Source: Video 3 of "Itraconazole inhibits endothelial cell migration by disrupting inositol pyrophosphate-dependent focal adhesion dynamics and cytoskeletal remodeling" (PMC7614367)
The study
The authors ask how the antifungal drug itraconazole, which is being repurposed as an anti-angiogenic agent, acts on cultured endothelial cells. They look at focal adhesions, the actin cytoskeleton and cell motility, and at the enzyme IP6K1 and its product 5-InsP7.

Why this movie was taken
It is the vehicle (DMSO) control for a companion movie of itraconazole-treated cells (3 µM, 24 h). The cells are human umbilical vein endothelial cells (HUVECs) expressing GFP (green), used here to show cell shape and position; it does not mark a specific structure. Cells were plated on a glass-bottom dish and imaged live on a confocal microscope. Single panel, one channel. The methods state one picture per minute for 30 min; the file holds about 37 distinct frames, so the exact duration is slightly unsure. No clock, scale bar or label is visible in the first and last frames.

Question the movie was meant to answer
How do the outline and position of control endothelial cells behave over the recording?

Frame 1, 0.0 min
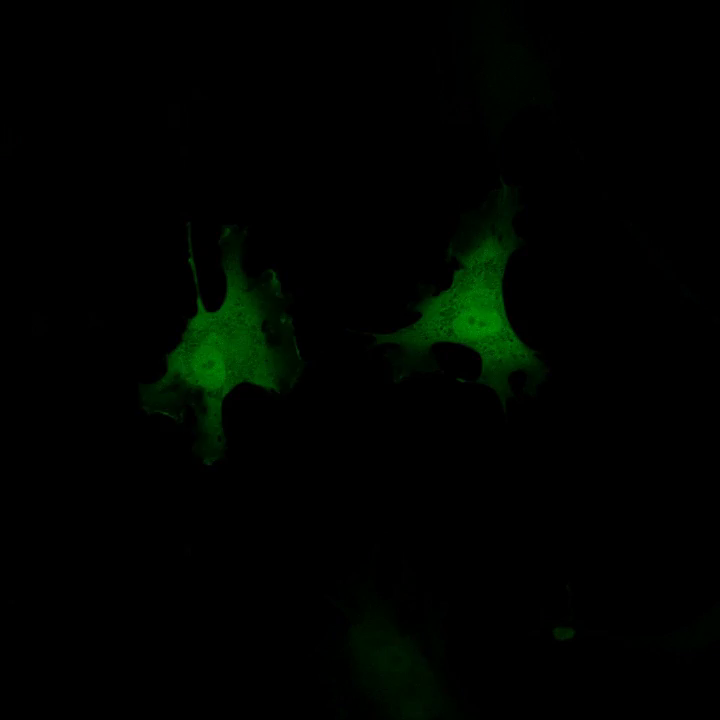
These are sparse human endothelial cells, which in a vessel would lie in a continuous sheet but here crawl singly on glass. In such cells, Arp2/3-branched actin typically pushes out thin lamellipodia, integrin-based focal adhesions grip the substrate, and myosin II pulls on the anchored edges and releases old ones. The study asks whether itraconazole, through IP6K1 and 5-InsP7, disturbs this cycle; the vehicle-treated cells set the baseline. Soluble GFP fills cytoplasm and nucleus, so it reports cell outline and thickness, not actin or adhesions.

Both well-expressing cells are spread and multipolar, with no single dominant front. Smooth concave edges arc between their protrusions, as expected where a contractile cortex is strung between adhered tips. One cell has a broad, dim, and therefore thin, lamella facing its neighbour, rimmed by brighter patches that are probably folded-up ruffles; similar patches edge its foot and arm tips. It also has a long, thin process, perhaps a retraction fibre. The neighbour extends a tapered arm toward it and, underneath, reaches a thin, bright-tipped finger most of the way across the mouth of a rounded, cell-free notch. Its nucleus shows dark nucleoli, and small dark spots in the cytoplasm are probably vesicles or other organelles that exclude GFP. Both look healthy and poised to remodel, but one frame cannot show which edges are advancing.

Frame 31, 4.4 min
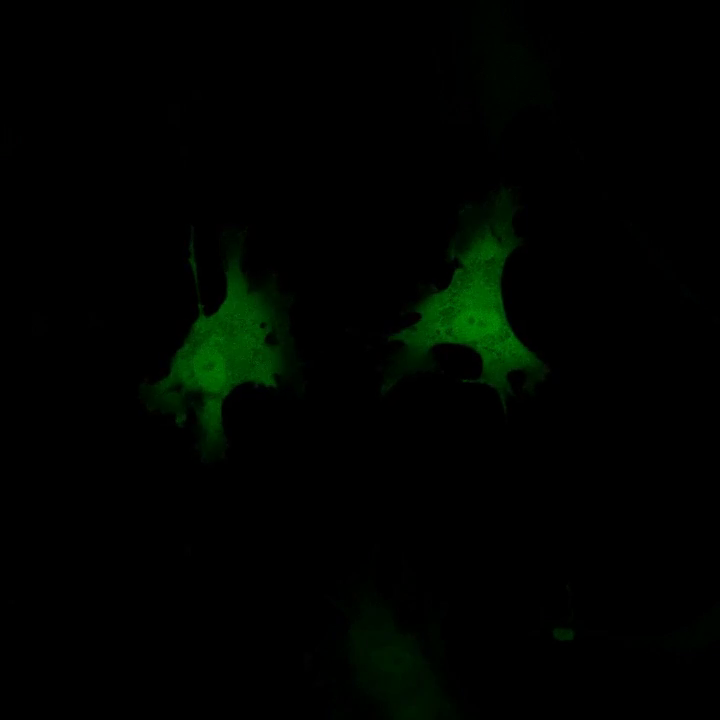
Both cells remodel their edges while their bodies stay put: the nuclei barely shift, so this is local protrusion and retraction rather than net migration. In the cell with the tapered arm, the faint tip reaching toward its neighbour draws back, mostly after about 3 min, while the thin lamella beneath it extends outward. A cleft also opens on the arm's other side. Probably the tip's adhesions let go under myosin pull while actin polymerisation pushes the neighbouring edge forward, so the cell swaps one foothold for another.

In the other cell, the cell-free or very thin patch in the lamella shrinks to two small holes, which suggests cytoplasm spreading back into it. The trailing process persists but thins near its base, which fits a retraction fibre without proving it. The bright rim patches I called ruffles vanish by 1.5 min on several sides at once; ruffles can collapse that fast, but a small focus shift would do the same.

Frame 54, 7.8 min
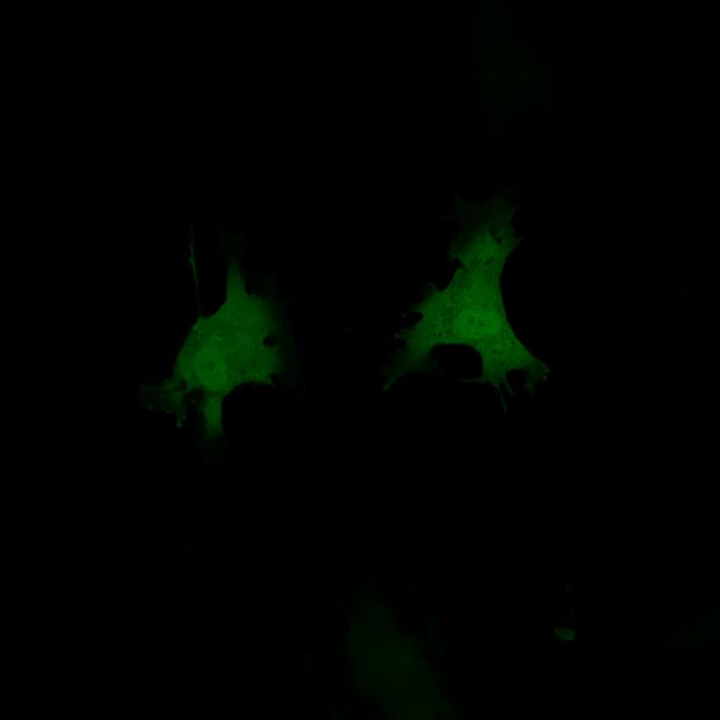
The cells reshape their margins without moving their nuclei, but the first cell is now losing footing overall: its footprint falls by about a seventh while its neighbour's holds. In its upper and lower arms the dense cytoplasm draws back toward the body, leaving dim ends. Those ends lose GFP several times faster than the body does, so cytoplasm is probably draining from them under contraction. An upward focus drift could also hide thin edges, but would not easily shorten the dense core of an arm. GFP also dims over both cell bodies together, which is more likely an imaging change than biology.

The clearest gain is at the neighbour's far end, where from about 5.3 min a second corner pushes out beside the original narrow tip, probably by branched actin, making a thin, ragged fan; the original tip sinks back a little. Meanwhile its tip facing the first cell shortens slightly, and the lamella beneath narrows to a sharper point. That pairing fits contraction against a few remaining adhesions, and extra spikes under its opposite foot look like strands left as that edge withdraws.

In the first cell, the smaller of the two lamellar holes fills in gradually while the larger persists, extending the earlier closure; a shrinking vacuole could look similar. Its long process keeps its distant end as its base stays faint.

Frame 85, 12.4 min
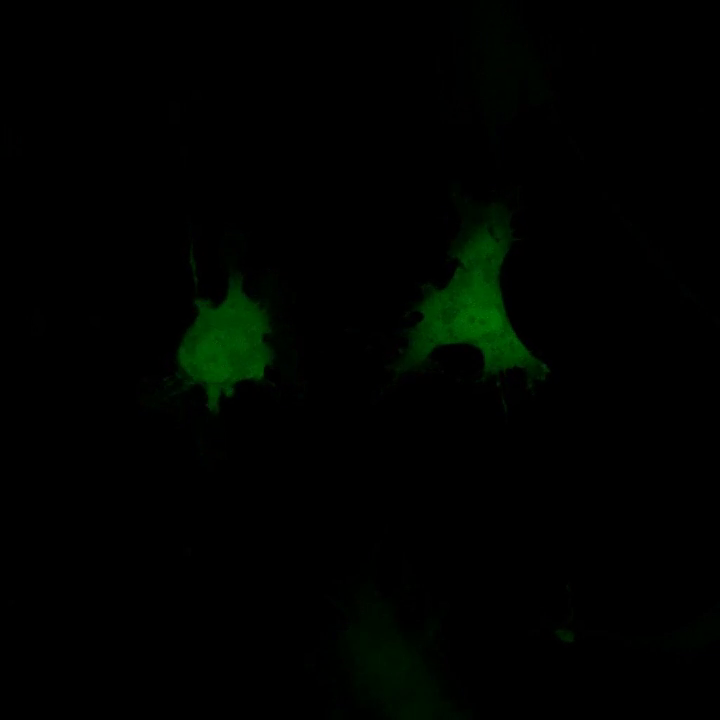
The first cell's contraction now reaches its centre: its body gathers into a compact mass while its arms shorten, and its nucleus starts to shift away from the withdrawing lower arm. That arm narrows and turns knobbly at about 10 min, then draws in to a stub, and its broad side foot breaks into fine strands. This order fits myosin II pulling cytoplasm inward faster than all adhesions release, leaving retraction fibres. The surviving lamellar hole becomes an open notch as its thin outer rim fades, which argues against a vacuole and reverses the earlier closure.

The neighbour contracts less. Its arm facing the first cell shortens, leaving a faint strand, and the finger across its notch draws in by about 11.5 min. Its far fan shifts rather than collapses: the original corner dims away while the newer one extends a slender tip, so loss and gain sit side by side in one protrusion. Its nucleus stays put.

The first cell's nucleus also blends into its cytoplasm, as expected if the body thickens. An upward focus drift could do this too and hide thin lamellae, but would not easily explain the knobbly, shortening arm.

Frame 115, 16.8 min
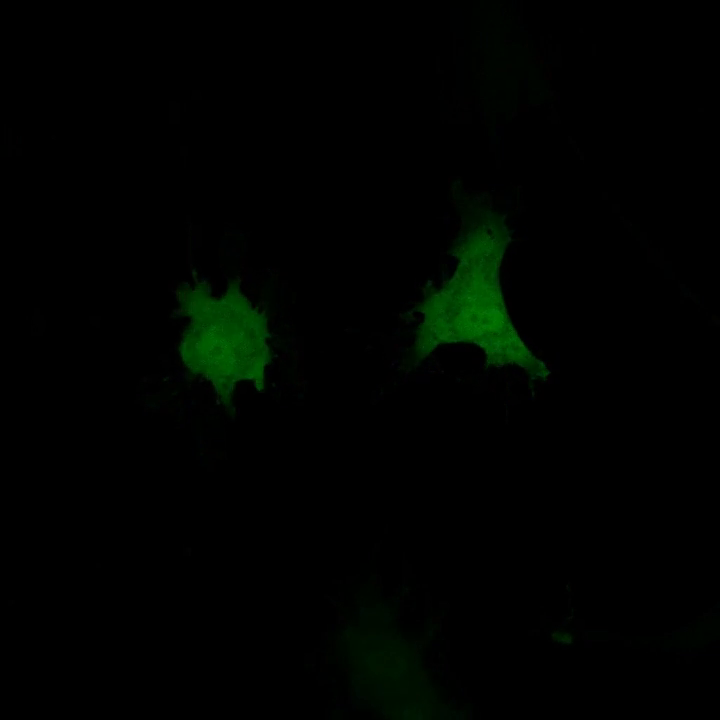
The first cell, after contracting, starts pushing out again in selected places, so the contraction was not simply a lasting collapse. At the base of its long process, a small corner present at 12.4 min swells within a minute into a smooth lobe, then broadens and turns spiky by 16.8 min. Internal pressure may have inflated the lobe before actin took over its edge, though GFP cannot show this. The process shortens to a remnant as the lobe grows; it holds too little cytoplasm to account for the lobe alone. Because protrusion restarts here, "trailing" was a premature label. On the opposite side, the old stub withdraws by about 13.2 min, and a tapered point then extends close by.

The cell body moves during this change: the nucleus shifts about a fifth of its own length toward the lobe side, away from the withdrawn lower arm, and then stops by about 16 min. Releasing the lower anchorage probably let the remaining adhesions and cortex recentre the body. The nucleus is also discernible again, which fits partial flattening or a focus change.

The neighbour keeps withdrawing: its arm facing the first cell shortens, and its opposite foot narrows and loses spikes. The tip of its far fan persists, and its nucleus has barely moved.

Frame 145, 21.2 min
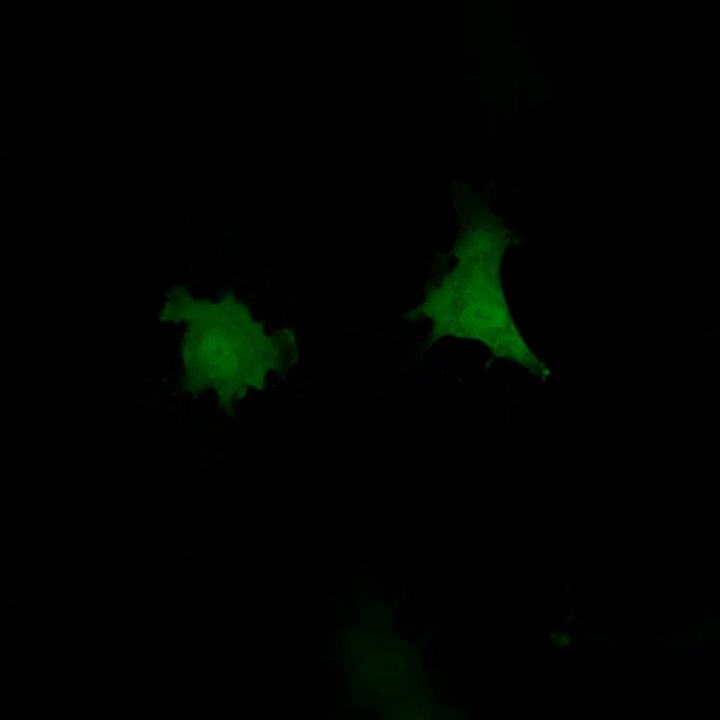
The first cell is now in a clear protrusive phase, spreading on two nearly opposite sides at once. Toward its neighbour, a faint sheet appears by about 17.6 min and widens steadily through 20.4 min. It is much dimmer than the body, so it is thin, as expected of a lamellipodium probably driven by branched actin rather than a pressure-filled bleb. By 21.2 min its rim brightens, which suggests the edge is folding up into a ruffle, perhaps because new adhesions hold it poorly. On the far side, the earlier lobe lengthens into a broad, jagged foot, and cytoplasm partly fills the notch between the lower points. The nucleus barely shifts: with opposing fronts, the cell spreads rather than polarises.

The neighbour remains mostly contractile, and its body begins to move. Its lower arm facing the first cell thins to a spike and its opposite foot narrows to a bright tip, perhaps still anchored. As that footing is lost, its nucleus shifts by roughly an eighth of its length away from the first cell and toward the far fan. Weakly labelled cells at the margins do not share this direction, so it is not simply stage drift. A faint sheet also fills a notch along its side by 21.2 min, so protrusion is restarting there too.

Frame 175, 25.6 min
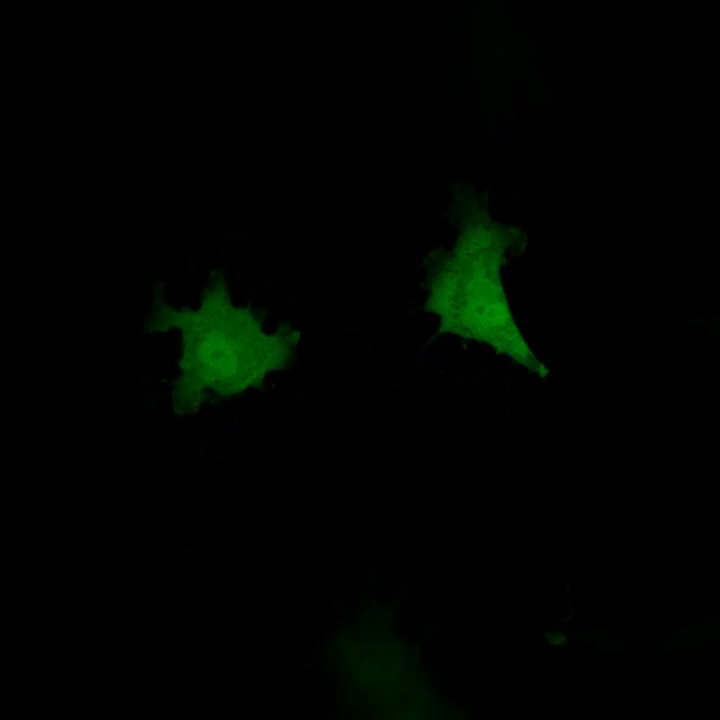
The first cell consolidates one protrusion and starts others, so it becomes star-shaped instead of choosing a front. The thin sheet facing its neighbour stops advancing, but its bright rim fades by about 23.4 min and denser cytoplasm fills in behind a nearly stationary edge. I suggested new adhesions held this edge poorly; its persistence argues against that, and some have probably matured. A new foot grows from the cell's lower side from about 22.6 min as the spike beside it withdraws, and an arm rises from the opposite side, mostly after 23.4 min. The older far foot splays into two tips. Its nucleus hardly moves, probably because competing protrusions cancel.

The neighbour now also restarts protrusion: its side sheet gains a faint rim by 24.1 min, then fills in, and a small lobe curls out on the opposite side. Meanwhile its pointed arm toward the first cell retracts to a blunt edge, leaving a strand below, probably a retraction fibre. Its tapered foot holds, perhaps still anchored. Its nucleus keeps creeping the same way and has now moved about a quarter of its length since 16 min. Withdrawal on one side with new lobes ahead looks like a slow, weakly polarised displacement rather than activity in place.

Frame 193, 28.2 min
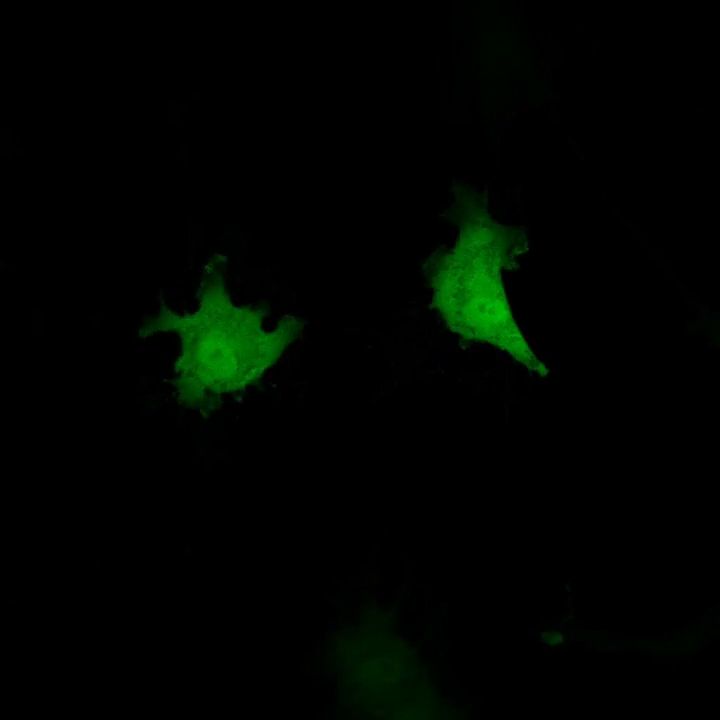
The first cell lengthens arms in two directions: the arm opposite its lower foot extends steadily, and by 27.4 min its tip has a bright rim, probably actin pushing the edge out while part of it folds up as a ruffle. The lower tip of the older far foot also reaches outward until about 27.4 min, narrowing as it goes. Meanwhile the lower foot, new only minutes ago, loses its broad edge and breaks into ragged lobes, with bright folds along the adjoining margin. That looks like membrane buckling as myosin II pulls in a poorly held edge. The sheet facing the neighbour narrows into a tapered arm whose tip still holds or inches forward, so its adhesions probably survive at the tip while its lower flank retracts.

The neighbour draws in the strand below its blunt edge, which is a stub at 26.5 min and gone by 27.4 min, as expected of a retraction fibre letting go, and that corner rounds up. Its curled side lobe grows and gains a bright rim, while the tapered foot remains anchored. The first cell's nucleus hardly moves, so its extra arms have not become migration; the neighbour's creeps only slightly. Both bodies brighten together, and so do the weakly labelled cells, so this is an imaging change rather than simultaneous thickening.

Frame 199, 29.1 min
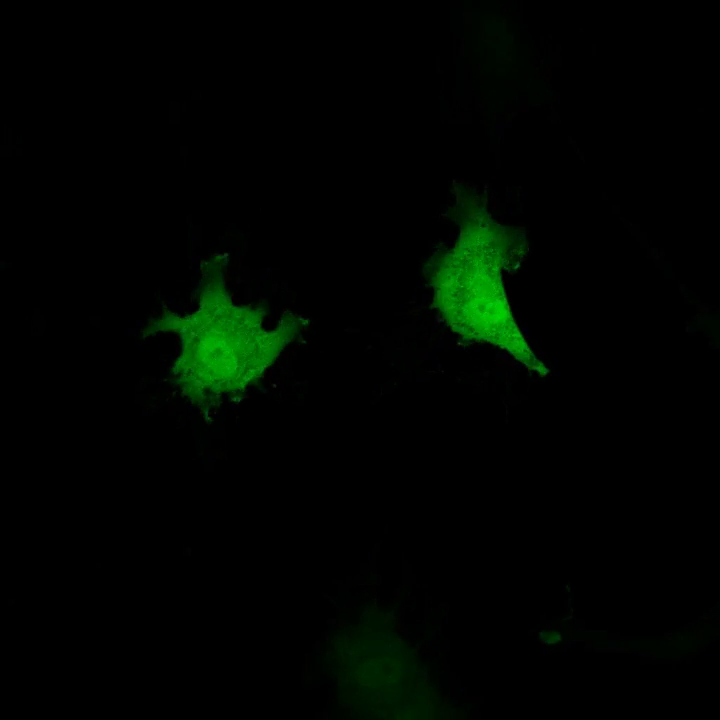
The first cell keeps remodelling its tips while withdrawing weakly held margins. Its upper arm holds its length as the bright rim widens across the tip, consistent with a ruffling lamellipodium still working there. The arm facing the neighbour also gains a bright, ragged tip, so protrusion is probably restarting where adhesions survived. A small spike now stands out on that arm's lower flank, perhaps a retraction fibre left as the flank drew in. The lower foot narrows into pointed strands and the far foot thins, as expected if myosin II pulls cytoplasm back faster than the last adhesions release.

The neighbour's curled side lobe fills out into the notch beside it, while its tapered foot stays anchored. Sharper cytoplasmic dark spots in both cells probably reflect focus.

Neither nucleus moves detectably in this short step. The first cell has so far changed its outline repeatedly with little displacement, whereas the neighbour has rebuilt its margins while its nucleus crept away from the first cell; GFP alone cannot show how their adhesions or actin turned over.

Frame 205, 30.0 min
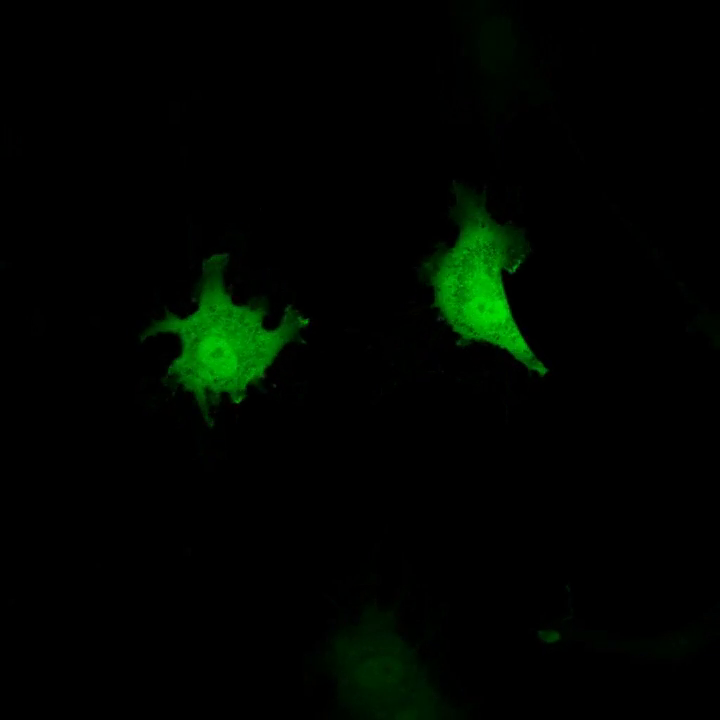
The first cell ends the recording still exploring through separate tips. Its arm facing the neighbour splits into two prongs with bright, ragged ends, as expected if actin keeps pushing where the tip grips while the membrane between lags or folds back. Its upper arm keeps its length and its bright rim, now an even band along a blunt end, so the edge is probably still ruffling there without gaining ground. The lower foot narrows to one main strand whose tip holds or edges slightly outward, so it is not simply withdrawing as I suggested; the tip is probably still attached.

The neighbour's side lobe keeps its bright rim and spreads slightly, while the tapered foot remains anchored.

Both nuclei hold their places in this last step, but their histories differ. The first cell's made one shift of about a third of its length during the contraction and then stayed. The neighbour's crept about a third of its length in one direction, away from the first cell, from about 16 min onward as it lost footing behind and grew lobes. Over about 30 minutes, these control cells repeatedly extended, retracted and rebuilt parts of their margins; one only recentred, and the other began a slow displacement. With two well-expressing cells and only GFP, this does not give a typical migration rate or adhesion turnover.

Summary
Isolated endothelial cells probe the substrate by pushing out thin edges, known from other work to depend largely on branched actin, gripping with integrin adhesions and pulling back with myosin II. Here GFP shows only the resulting outlines. At 0.0 min both cells are broadly spread and multipolar. By 7.8 min the first cell's arms are draining of cytoplasm, while the neighbour's far end pushes out a second corner and its tips facing the first cell draw back. By about 13 min the first cell is a compact mass, having lost nearly half its footprint when thin edges are counted. It protrudes again from then on, forming a foot and a thin ruffling sheet by 21.2 min, and ends star-shaped, with separate arms at 28.2 and 30.0 min. The neighbour loses most of its footing toward the first cell by 21.2 min, then adds lobes on two sides while one tapered foot holds. Both end less spread than at their widest, so remodelling included a net loss of thin footing.

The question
The movie answers this partly. The outlines of control cells change continually: every four to five minutes the area gained plus lost equals about 10–40% of the footprint. Sparse, immortalised HUVECs cycle similarly in other work, with single protrusions and retractions lasting four to five minutes (PMC11378911). Positions change less, and differently. The first cell's nucleus shifts about a third of its length while the body contracts, mostly between about 9 and 16 min, and then stays. The neighbour's nucleus creeps about a third of its length away from the first cell from about 16 min to the end. So edges turn over fast while bodies move slowly, and 30 min is short for judging migration. In the companion itraconazole movie, cells measured the same way change only about 4–10% of their footprint per interval. That agrees with less edge activity, but it is one field per condition, and focus changes in the control inflate its value. In mouse fibroblasts, losing IP6K1 reduces spreading and migration (PMC4913618); GFP here reports neither adhesions, actin nor 5-InsP7.

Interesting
First, the neighbour's tapered foot stays in place while most of its margin is rebuilt, and the smooth concave edge beside it persists. A mature adhesion under tension may anchor it. I am confident of the persistence, less of the cause; imaging paxillin and actin, then cutting the edge with a laser, would test it.

Second, the neighbour's nucleus begins to move only as its footing toward the first cell gives way, and before its new lobes are large. Loss of rear anchorage, more than a strong front, may therefore set off displacement; the first cell's single shift during arm withdrawal looks similar. I have moderate confidence in the order and low confidence in the cause. Releasing one edge locally, by optogenetic RhoA activation, and tracking the nucleus would test it.

Third, both cells lose footing in the first two-thirds, and the first partly respreads. Light stress or handling might add to spontaneous cycling. The timing is only loosely shared, since the first cell is smallest at about 13 min and the neighbour at about 19 min, so my confidence is low. Varying light dose, omitting DMSO and recording for hours with z-stacks would separate these from focus changes.

